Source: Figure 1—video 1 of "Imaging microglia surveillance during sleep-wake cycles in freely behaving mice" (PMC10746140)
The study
The authors mount a miniature two-photon microscope on the head of mice that move freely, record EEG/EMG and behaviour video at the same time, and ask whether microglia in the somatosensory cortex change with brain state, and what signals might control this.

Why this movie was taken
It is part of the basic description of the imaging method. Microglia express GFP under the Cx3cr1 promoter (Cx3cr1-GFP heterozygous male mice, 2–3 months old), shown here in greyscale, and are seen through a cranial window, 50–100 µm below the cortical surface. Single panel, one continuous recording of about 1 h, acquired at 5 Hz and shown as raw data with 10-frame averaging. The printed clock runs from 0 to 59 min over 293 frames, so about 12 s per movie frame (inferred from the clock). Field of view 220 × 220 µm; scale bar 30 µm. A separate video is captioned as corrected for xy motion artifacts; this one is labelled raw. The animal's sleep or wake state is not given for this movie.

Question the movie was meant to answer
Can individual microglia and their processes be followed over a long recording in a freely behaving mouse, and what do their shape, position and brightness do over that time?

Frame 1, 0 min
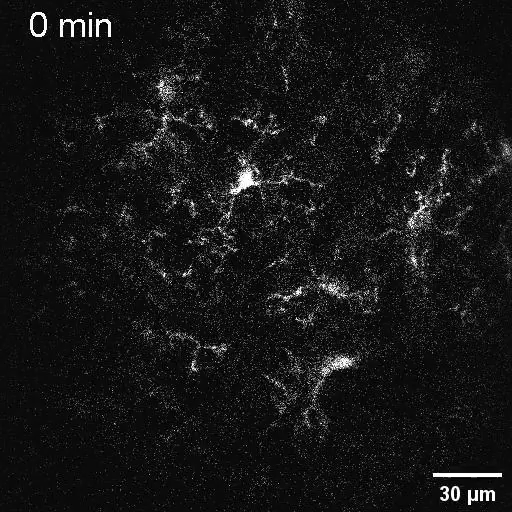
Microglia, the resident immune cells of the brain, share out this patch of somatosensory cortex. Each has a small soma and branched processes; in other two-photon work the somata stay largely in place for hours while the processes extend and retract over minutes, sampling synapses, neurons and vessels. Extracellular ATP/ADP, acting through P2Y12, attracts processes, and noradrenaline, acting through β2 receptors, restrains surveillance [PMC10925421], so brain state could plausibly alter it. Here Cx3cr1-driven GFP fills the cytoplasm, so its signal reports cell shape rather than activity. The recording tests whether the same cells can be followed for an hour as the mouse moves freely.

At the start, the cells look ramified and surveillant. One microglia has a compact soma about 9 µm across and a thin, branching process reaching about 30 µm sideways, while its neighbours send out arbors from somata roughly 35–75 µm apart, consistent with tiling. I see no cluster of amoeboid cells or processes converging on a site, so nothing suggests a local injury response. The lower cell has a stout, elongated soma beside a large unlabelled area, possibly a vessel, but it also sends out a forked process. That favours microglia: perivascular macrophages also express this GFP, but are elongated and lack processes in other cortex work [PMC12216979]. Isolated process fragments probably belong to cells above or below this thin optical section. One frame cannot show motility or sleep–wake state.

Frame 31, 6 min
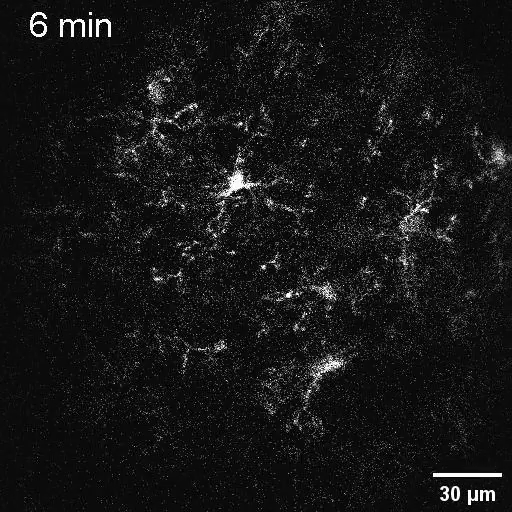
The microglia hold their territories while their fine arbors are remodelled, as expected of surveillance. The compact cell shows it best: its upper lateral process, over 30 µm long at the start, keeps its reach for about two minutes, then loses its distal part step by step to end nearer 20 µm from the edge of the soma. A loss of roughly 10 µm over four minutes fits the known speeds of process retraction, probably by local cytoskeletal disassembly. A second lateral branch just below it, present from the start and of similar reach, stays forked and in place over the same minutes, so the loss is local to one process rather than a change in the whole cell or in focus.

The right-hand cell gains a short process on the side facing the compact cell. The cell below centre keeps the reach of both its arms, a little over 20 µm, while the comb of twigs at the end of one arm is drawn out into a single thin branch. The compact cell's descending branch ends in a dense tuft of short twigs that rearranges within the same area.

All somata shift together by about 3–5 µm, indicating tissue or field displacement, not migration. Processes neither converge nor turn amoeboid, so nothing suggests an injury response.

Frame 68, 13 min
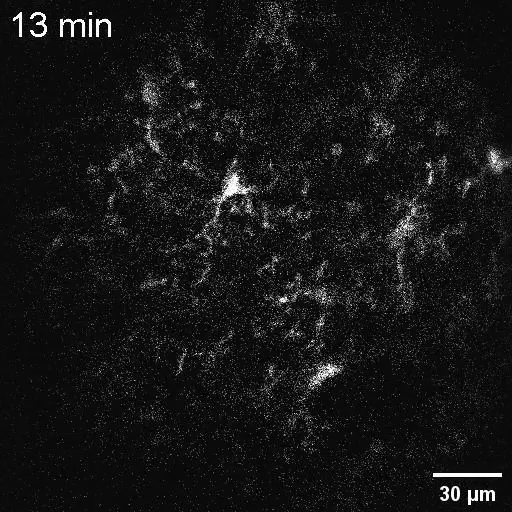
The microglia keep sampling from fixed somata, and the compact cell redistributes twigs around a stable skeleton. Its descending branch already reached about 40 µm; between 6 and 9 min its thin distal stretch becomes thicker and continuous while the terminal tuft thins out, and by 13 min it ends near 45 µm. Net growth is therefore at most about 5 µm in seven minutes. Its upper lateral process shortens further, from about 24 to 16–19 µm from the soma centre, while a new stout branch of about 10 µm grows from the lower edge of the soma from about 9 min onward, beside a few knob-like twigs. The lower lateral branch stays in place, though beaded. Opposite changes on one cell fit local actin assembly and disassembly.

The upper-left cell builds a longer, better-defined arbor: an arm extends outward and turns downward by about 8 min, and a second, oblique twig lengthens on the side facing the compact cell. In the last 12 s, fine processes blur on every cell at once as the field slips by about 3 µm. That is movement within one averaged frame, not coordinated retraction. Without EEG/EMG, brain state cannot be inferred.

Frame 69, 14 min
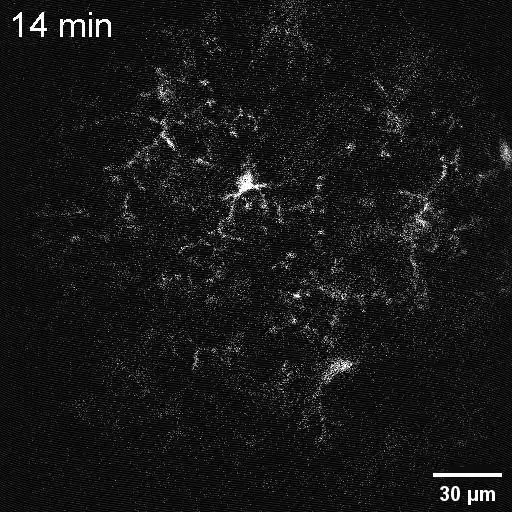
The microglia have kept their arbors, and no true remodelling can be claimed over this interval of about 12 s. Fine processes return sharply on several cells at once: the upper-left cell regains its branched arbor, and the right-hand cell shows thin branches where there was a haze. Regrowing so many branches together is impossible at this speed, which supports the earlier reading that the fading was movement. All somata shift together by about 6 µm with their spacing nearly unchanged, so the tissue or field moved rather than the cells migrating.

The compact cell's descending process is clear for about 20–25 µm and only faint beyond that in this single noisy frame. Even processes rushing toward an injury in awake mice advance at about 1.6–2.5 µm/min [PMC6513965], so a loss of 15–20 µm in 12 s cannot be retraction; the distal stretch has probably dropped below the noise. The lower cell's forked descending process is still there, which favours a microglia over a macrophage.

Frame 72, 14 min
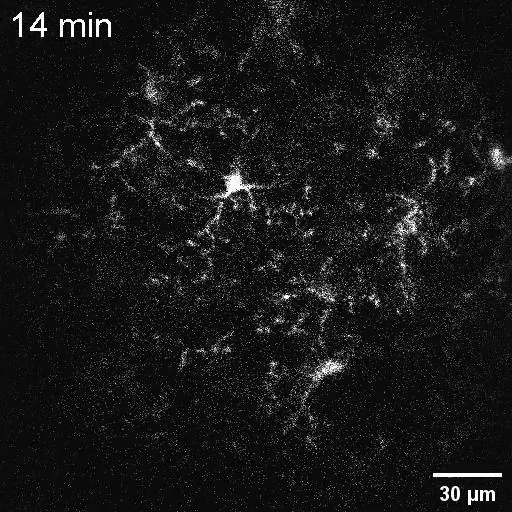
The microglia keep their arbors over this roughly 36 s interval; what moves is the whole field. The somata stay together about 6 µm away from their earlier position for some 36 s, then jump back by about 5 µm in the final 12 s or so, close to where they stood before, with their spacing unchanged to within about half a micrometre. An out-and-back excursion of this kind fits brain or microscope displacement as the mouse moves, not migration.

Once the displacement is allowed for, the same branches are present before and after. The compact cell's descending process is traceable to about 45 µm, its upper lateral process ends about 15 µm from the soma, its stout lower branch is still about 10 µm long, and the lower cell keeps its forked descending process. The patterns before and after match as closely as in quiet stretches of the recording, so there is no sign of a lasting focus change. Tip sampling of a micrometre or less may continue, but could not be seen in so short a time.

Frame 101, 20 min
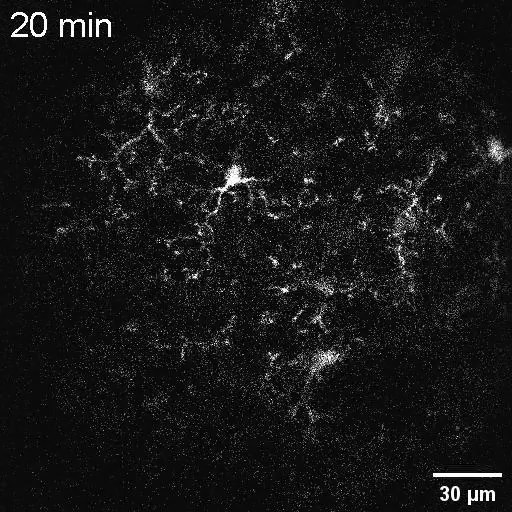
The microglia now show surveillance more convincingly: their somata shift together by only about 3 µm over six minutes while individual processes change in different ways. On the compact cell, a process facing the upper-left cell becomes traceable from about 18 to 25 µm and ends in a small bulb, a short crossbar-like twig forms just beneath the soma at about 16–17 min, and a neighbouring lower branch grows a hooked end about 25 µm from the soma and becomes more continuous by 20 min. The upper lateral process shortens by only about 4 µm, and the stout lower branch and the long descending branch keep their reach, about 14 and 45 µm. A bright spot about 22 µm below the soma fades by about 18–19 min; it is never visibly joined to the cell, so it may be the end of a process from another depth.

Below centre, a descending stem keeps about 15 µm, while a separate tuft beyond it fades by about 17 min. Such unequal changes probably reflect local actin assembly and disassembly rather than one focus shift. The right-hand cell's clearer processes alongside a hazier soma, however, could reflect a small depth change. I see no convergence suggesting injury.

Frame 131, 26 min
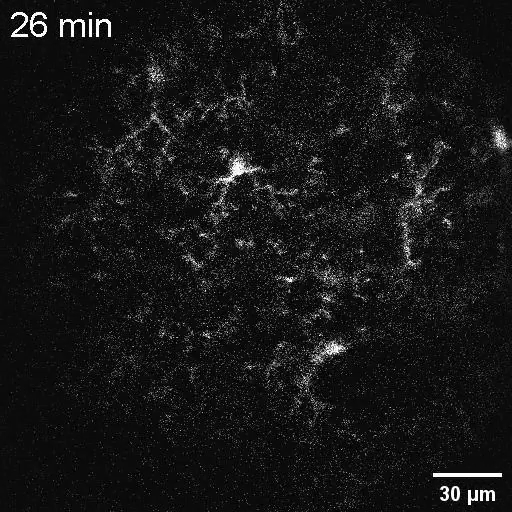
The microglia continue to remodel individual branches within stable territories until about 25 min. The cell below centre shows this best: a lateral process arcs about 20 µm toward the right-hand cell at 22–23 min, then bends into a shorter hook by 25 min. Its oblique descending branch becomes traceable for roughly 24 µm by 24 min. Actin-driven extension is plausible, but a nearby fragment was already visible at 20 min, so it may partly have joined the optical section. The compact cell keeps its main branches, while the short crossbar beneath its soma is gone by about 22 min, suggesting that stable primary processes support more labile twigs.

In the final minute all somata shift together by about 4–6 µm while fine processes blur on several cells, so movement during the averaged frames fits better than retraction. The compact cell's distal fragment remains about 45 µm from its soma. The lower cell's process curves beside an unlabelled area, possibly a vessel; its branching still favours a vessel-associated microglia over a macrophage.

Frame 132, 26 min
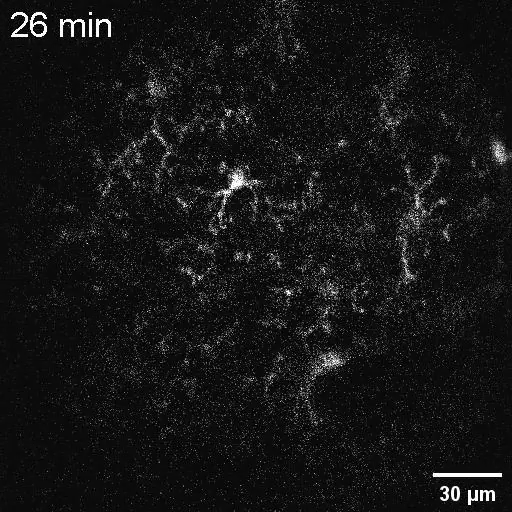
The microglia keep their positions relative to one another, and their main arbors persist while the tissue or field is displaced under the microscope. All somata shift by about 6 µm in about 12 s with their spacing nearly unchanged, which fits displacement and not migration. The compact cell's distal fragment is still about 45 µm from its soma, and the right-hand cell's descending process keeps its length, so neither cell has withdrawn its long branches.

The compact cell's lower branch, which curves down about 14 µm from the soma and has been there for well over ten minutes, stands out again beside the descending branch, while the lateral fragments beyond stay faint. This frame is still slightly blurred, so brightness differences between branches say little about growth: processes advance by a few micrometres per minute at most, less than 1 µm in this interval. Slower sampling may continue, but it cannot be resolved here.

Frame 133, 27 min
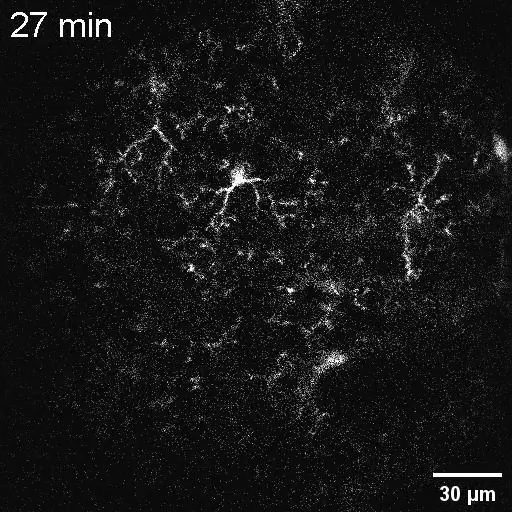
The microglia keep the same ramified layout, and no genuine remodelling can be claimed over this interval of about 12 s. Fine branches sharpen together on the upper-left, compact and right-hand cells while the somata shift by only about 1–3 µm. Less motion blur explains that more simply than synchronised outgrowth.

On the compact cell, the curved lower branch persists at a similar reach. The next branch outward still ends about 25 µm from the soma, now with a clear oblique end and horizontal side twigs. The lateral fragments that had faded are distinct again, so that fading was not retraction. The right-hand cell's descending process also keeps its length, consistent with stable primary branches carrying finer twigs.

The lower cell's descending process looks more broken, but processes move less than 1 µm in this time, so noise or a slight tilt is the likelier cause. No process convergence or amoeboid change suggests an injury response.

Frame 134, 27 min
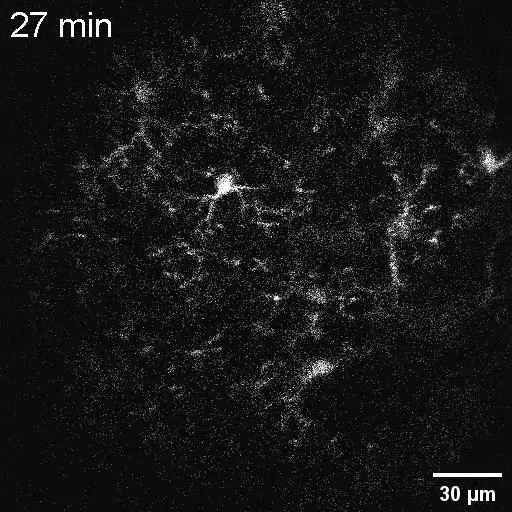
The microglia keep their arrangement and main branches while the tissue or field slips beneath the microscope, so this interval of about 12 s shows displacement rather than surveillance. All somata move together by about 7 µm with their spacing nearly unchanged, which rules out independent migration. The move brings more of a cell at the right edge into view, revealing a bright soma with a short process; that is not a newly arrived or activated microglia.

The slip also smears the finer processes. The compact cell's horizontal twigs stay crisp while its curved lower branch and the oblique end of the next branch fade, and the upper-left arbor blurs at the same moment. Branches lying along the mostly sideways movement would be spared, so blur is enough to explain this, though a passing depth change may contribute. Cytoskeletal retraction would not strike separate cells so quickly and together. The right-hand cell's descending process still spans about 23–25 µm, again showing a stable primary branch. Finer twig dynamics cannot be judged here.

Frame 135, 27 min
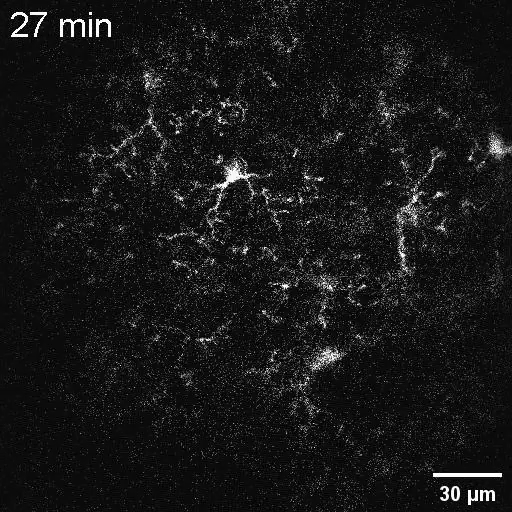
The microglia keep their territories and primary branches as the tissue or field slips sideways again, this time bringing fine processes back into view. All somata shift together by about 6 µm with only small changes in spacing, so this is not migration. The right-edge cell moves back toward the border and loses sight of its short process, supporting the view that it was never a new arrival.

The twigs that faded in the last interval reappear together: the upper-left arbor sharpens, and the compact cell's descending branch regains its side twigs and can be traced to about 30 µm. Such a complete return within 12 s shows that they had been blurred or briefly out of focus, not withdrawn. The oblique end of the branch beyond the curved lower one is distinct again too, together with the horizontal twigs it carries; both were visible before the slip, so they are parts of one small, forked branch rather than new growth. The right-hand cell's descending process still spans about 24 µm. Slower surveillance cannot be separated from motion here.

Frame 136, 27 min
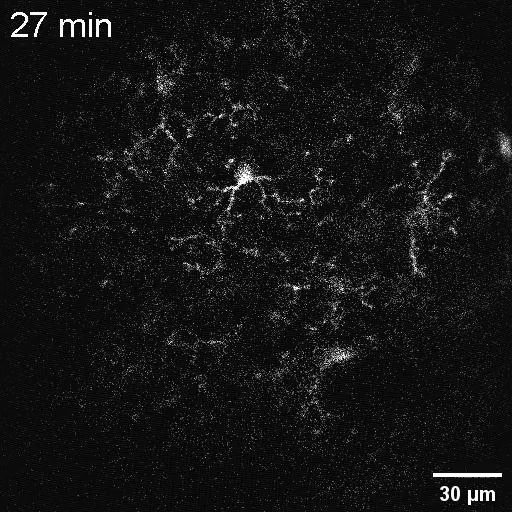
The microglia hold their territories and primary branches while the tissue or field slips sideways again. The somata move together by about 5 µm with little change in spacing, so displacement, not migration, explains it.

The compact cell shows how strongly a small tilt or depth change affects its apparent arbor. The oblique end of its outer lower branch dims, while a lateral twig about 17 µm long, which runs outward from near the curved lower branch, and a separate upright piece farther out become the clearer ones. Both the oblique and the lateral twig had been present for minutes, so only their relative clarity has changed; rewiring in 12 s would be far too fast. Their shared starting point suggests that both belong to this cell, though overlap in projection could mimic it.

The upper-left arbor becomes patchier at the same time, again favouring a small depth or tilt change. The right-hand cell's descending process still spans about 24 µm. Surveillance by fine twigs may continue but cannot be isolated.

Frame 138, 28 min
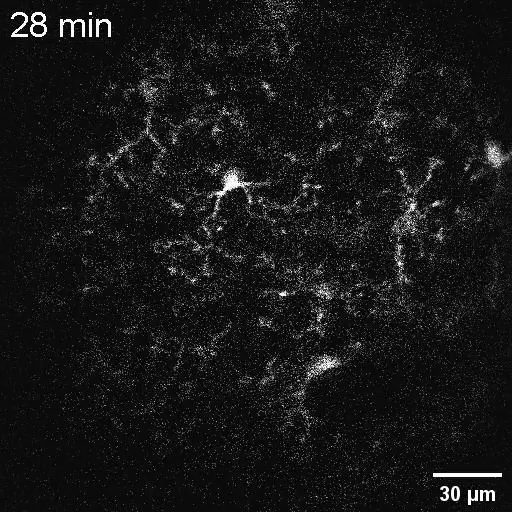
The microglia keep their territories and main branches, and the shared changes are best explained by displacement rather than surveillance. The somata barely move at first, then shift together by about 6 µm in the final 12 s or so with their spacing nearly unchanged, again ruling out independent migration. More of the right-edge cell returns to view.

The compact cell's lateral strand now runs almost continuously into the formerly separate upright piece, linking its curved lower branch to a fork roughly 32–35 µm from the soma. This strengthens the idea that those fragments belong to one arbor, although overlap remains possible. A second thin strand comes into view from a branch point on its descending process, running toward the cell below centre through two bright beads that had been visible on their own for some minutes. Growth is possible, but a strand joining beads already in place within half a minute more probably came into focus. The right-hand cell's forked upper arms look clearer, but that Y shape was already there.

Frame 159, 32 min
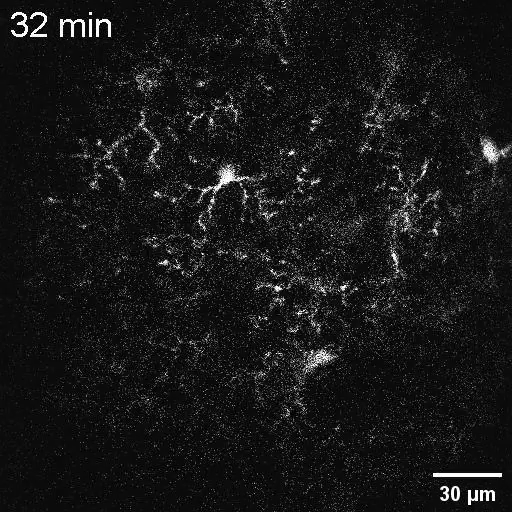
The microglia again show remodelling that outlasts single frames, with their somata nearly settled: over about four minutes these drift together by only about 3 µm. The most striking structure lies between two territories. From a branch point on the compact cell's descending process, a thin beaded strand runs about 25 µm toward the cell below centre, and at 28–30 min further beads continue almost to that cell's soma. It then becomes patchier while its outer end thickens into a bulb. Neighbouring microglia usually keep separate territories, so this may be a probing twig reaching a shared border, although overlap in projection could make the contact look closer than it is.

The cell below centre keeps the hooked twig on its right side, while the process on its left, with a bright swelling, becomes better branched by 31 min. The upper-left cell's descending arm shortens from about 28 to 23 µm, a first sign of local retraction. The compact cell's outward process, facing the upper-left cell, stays about 25–30 µm long, its curved branch and forked neighbour still reach about 30 µm, and the right-hand cell's descending process keeps its length, so primary branches are stable while twigs change.

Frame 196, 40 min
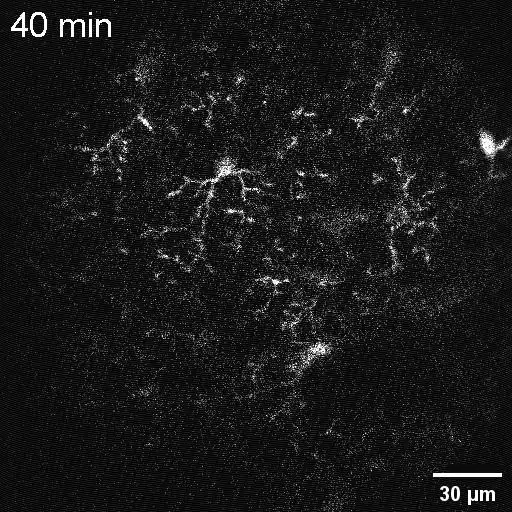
The microglia withdraw some branches while others hold or grow, the clearest surveillance so far, while their somata drift together by only 3–4 µm. The upper-left cell's descending arm shortens steadily from about 23 µm at 33 min to 16 µm by 36–37 min and about 11 µm by 40 min, thickening at its end as it goes. That is nearly 2 µm/min, a normal process speed, and its sister arm on the same cell stays in place, so local retraction fits better than a focus change. The cell below centre also loses the hooked twig on its right side, which is drawn back to the soma by about 35 min.

The compact cell's outward process holds a reach of about 25–30 µm. Beneath its curved branch, a bar-shaped twig grows from spots at about 33–34 min to about 10 µm and is connected by 40 min. The strand toward the cell below centre swells into a bright bulb at 33–36 min, then loses its link and shrinks to a faint Y-shaped twig, as a probing process would. The right-hand cell's descending branch keeps its tip, but its part nearest the soma fades from about 36 min as several somata dim, which suggests slow depth drift or tilt. No processes converge to suggest injury.

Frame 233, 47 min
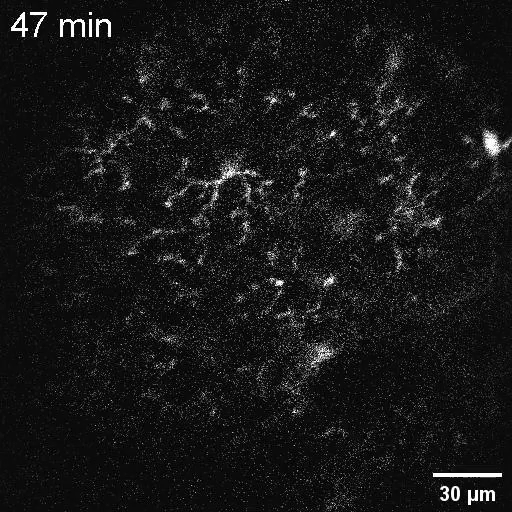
The microglia keep pruning and redeploying fine branches around steady somata, which drift together by only about 1–3 µm. The right-hand cell gives the clearest growth: a new oblique process leaves the lower side of its soma, toward the cell below centre, at about 43 min and lengthens from about 11 to 18 µm from the soma centre by 47 min. At nearly 2 µm/min, with a moving tip, this fits actin-driven extension.

The cell below centre retracts instead: a lateral twig through its bright swelling shrinks from roughly 14 µm at 40 min to 10 µm by 43 min and about 7 µm by 46 min, while the curved descending process beside it persists. Between the compact and right-hand cells, a horizontal strand of about 15–19 µm lasts until 45 min and fades by 46 min, while an upright strand beside it remains; that could be withdrawal or a tilt out of focus. The compact cell's curved branch keeps several side twigs, and from about 45 min it links downward with the bar-shaped twig beneath it, consistent with renewed sampling.

In the last 12 s, fine branches blur on several cells at once, so motion is likelier than retraction.

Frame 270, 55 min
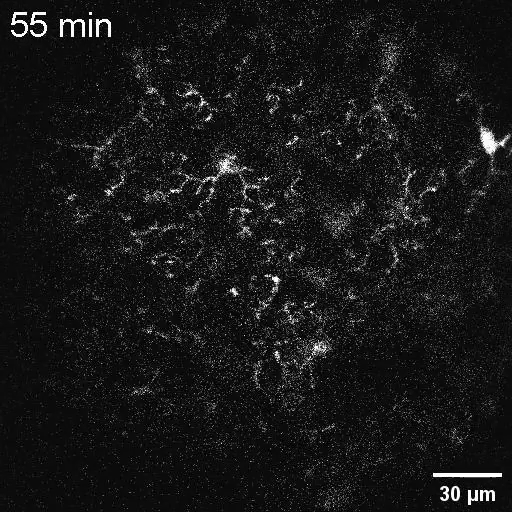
The microglia's fine branches are sharp again from the first frames, supporting motion in the last note, while the somata drift together by only about 2–4 µm. The compact cell extends on one side: its outward process lengthens gradually from about 32 to 37 µm, and its curved branch, now continuous with the crossbar-like twig, reaches about 30 µm. Its long descending branch is traceable for about 40 µm until about 51 min; then the middle stretch dims while the distal arc stays faintly in place, so retraction is not shown. The right-hand cell's new oblique process reaches about 20 µm by 49 min and then holds.

Slow depth drift or tilt is also at work. The compact, right-hand and upper-left somata keep dimming while the right-edge soma stays bright and its two thin processes pointing toward the right-hand cell become traceable, one of them out of what had been a faint oblique haze. The lower cell's thin processes sharpen from about 49 min, and by 50 min a strand joins its soma to a tuft about 20 µm away; this ramified form further favours microglia over macrophage. No processes converge to suggest injury.

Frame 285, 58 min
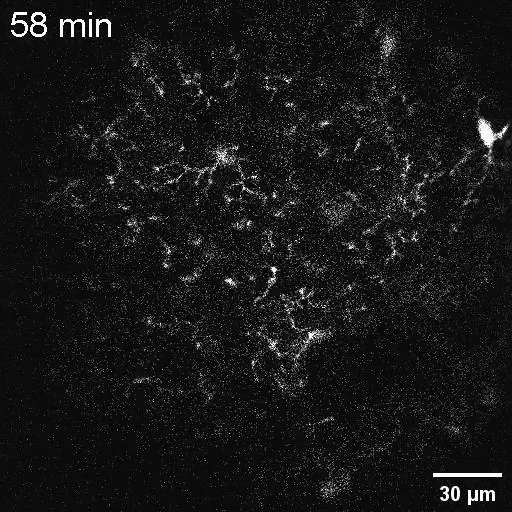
The microglia still sample from fixed territories, while a drifting field limits what counts as growth. Their somata shift together by about 4–6 µm with spacing nearly kept. The compact cell's outward process continues its slow extension, from about 37 to 39 µm, and a side branch of its curved process lengthens from roughly 11 to 14 µm; both changes are small and gradual, so slow extension is plausible. The crossbar-bearing branch keeps a reach near 28–30 µm to a knobbed end, but looks broken in the last frames as the soma dims, so retraction is unproven.

The lower cell keeps the strand that links its soma to a tuft about 20 µm away, now thicker and clearer, which confirms a ramified microglia. Below the compact cell, the hooked process keeps its roughly 15 µm shaft and a short upper arm. The right-edge cell's two thin processes now reach well into the gap beside the right-hand cell, one almost to its upper arm; because the right-edge soma has brightened while the others dim, tilt or depth drift has probably revealed them. No processes converge to suggest injury.

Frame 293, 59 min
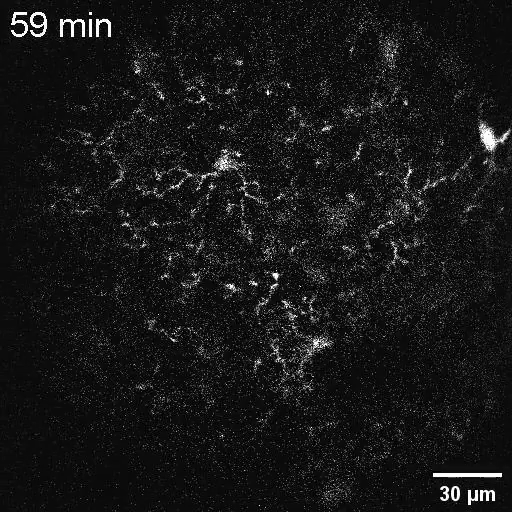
The microglia keep their territories to the end of the hour, and this last interval is mostly a brief movement followed by recovery. In the first 12 s, every arbor blurs along one oblique direction; in the next frame the branches are sharp again while the somata sit together only about 2–4 µm away. That fits brain or microscope motion, not cytoskeletal collapse and regrowth.

The compact cell's crossbar-bearing branch becomes continuous again to roughly 33 µm, joining a fragment already about 31 µm from the soma, so its earlier fading was not retraction. Its outward process still reaches about 40 µm. The lower cell's strand and tuft stay joined, and below the compact cell the hooked process keeps its shaft with only a stub of its upper arm. A thin process from the right-edge soma now runs almost unbroken for about 35–40 µm to the upper arm of the right-hand cell. This marks where two territories meet, though overlap in projection could exaggerate the contact.

The same cells and main branches can therefore be followed for about an hour without migration, amoeboid change or process convergence, but brief twig changes need motion and depth control.

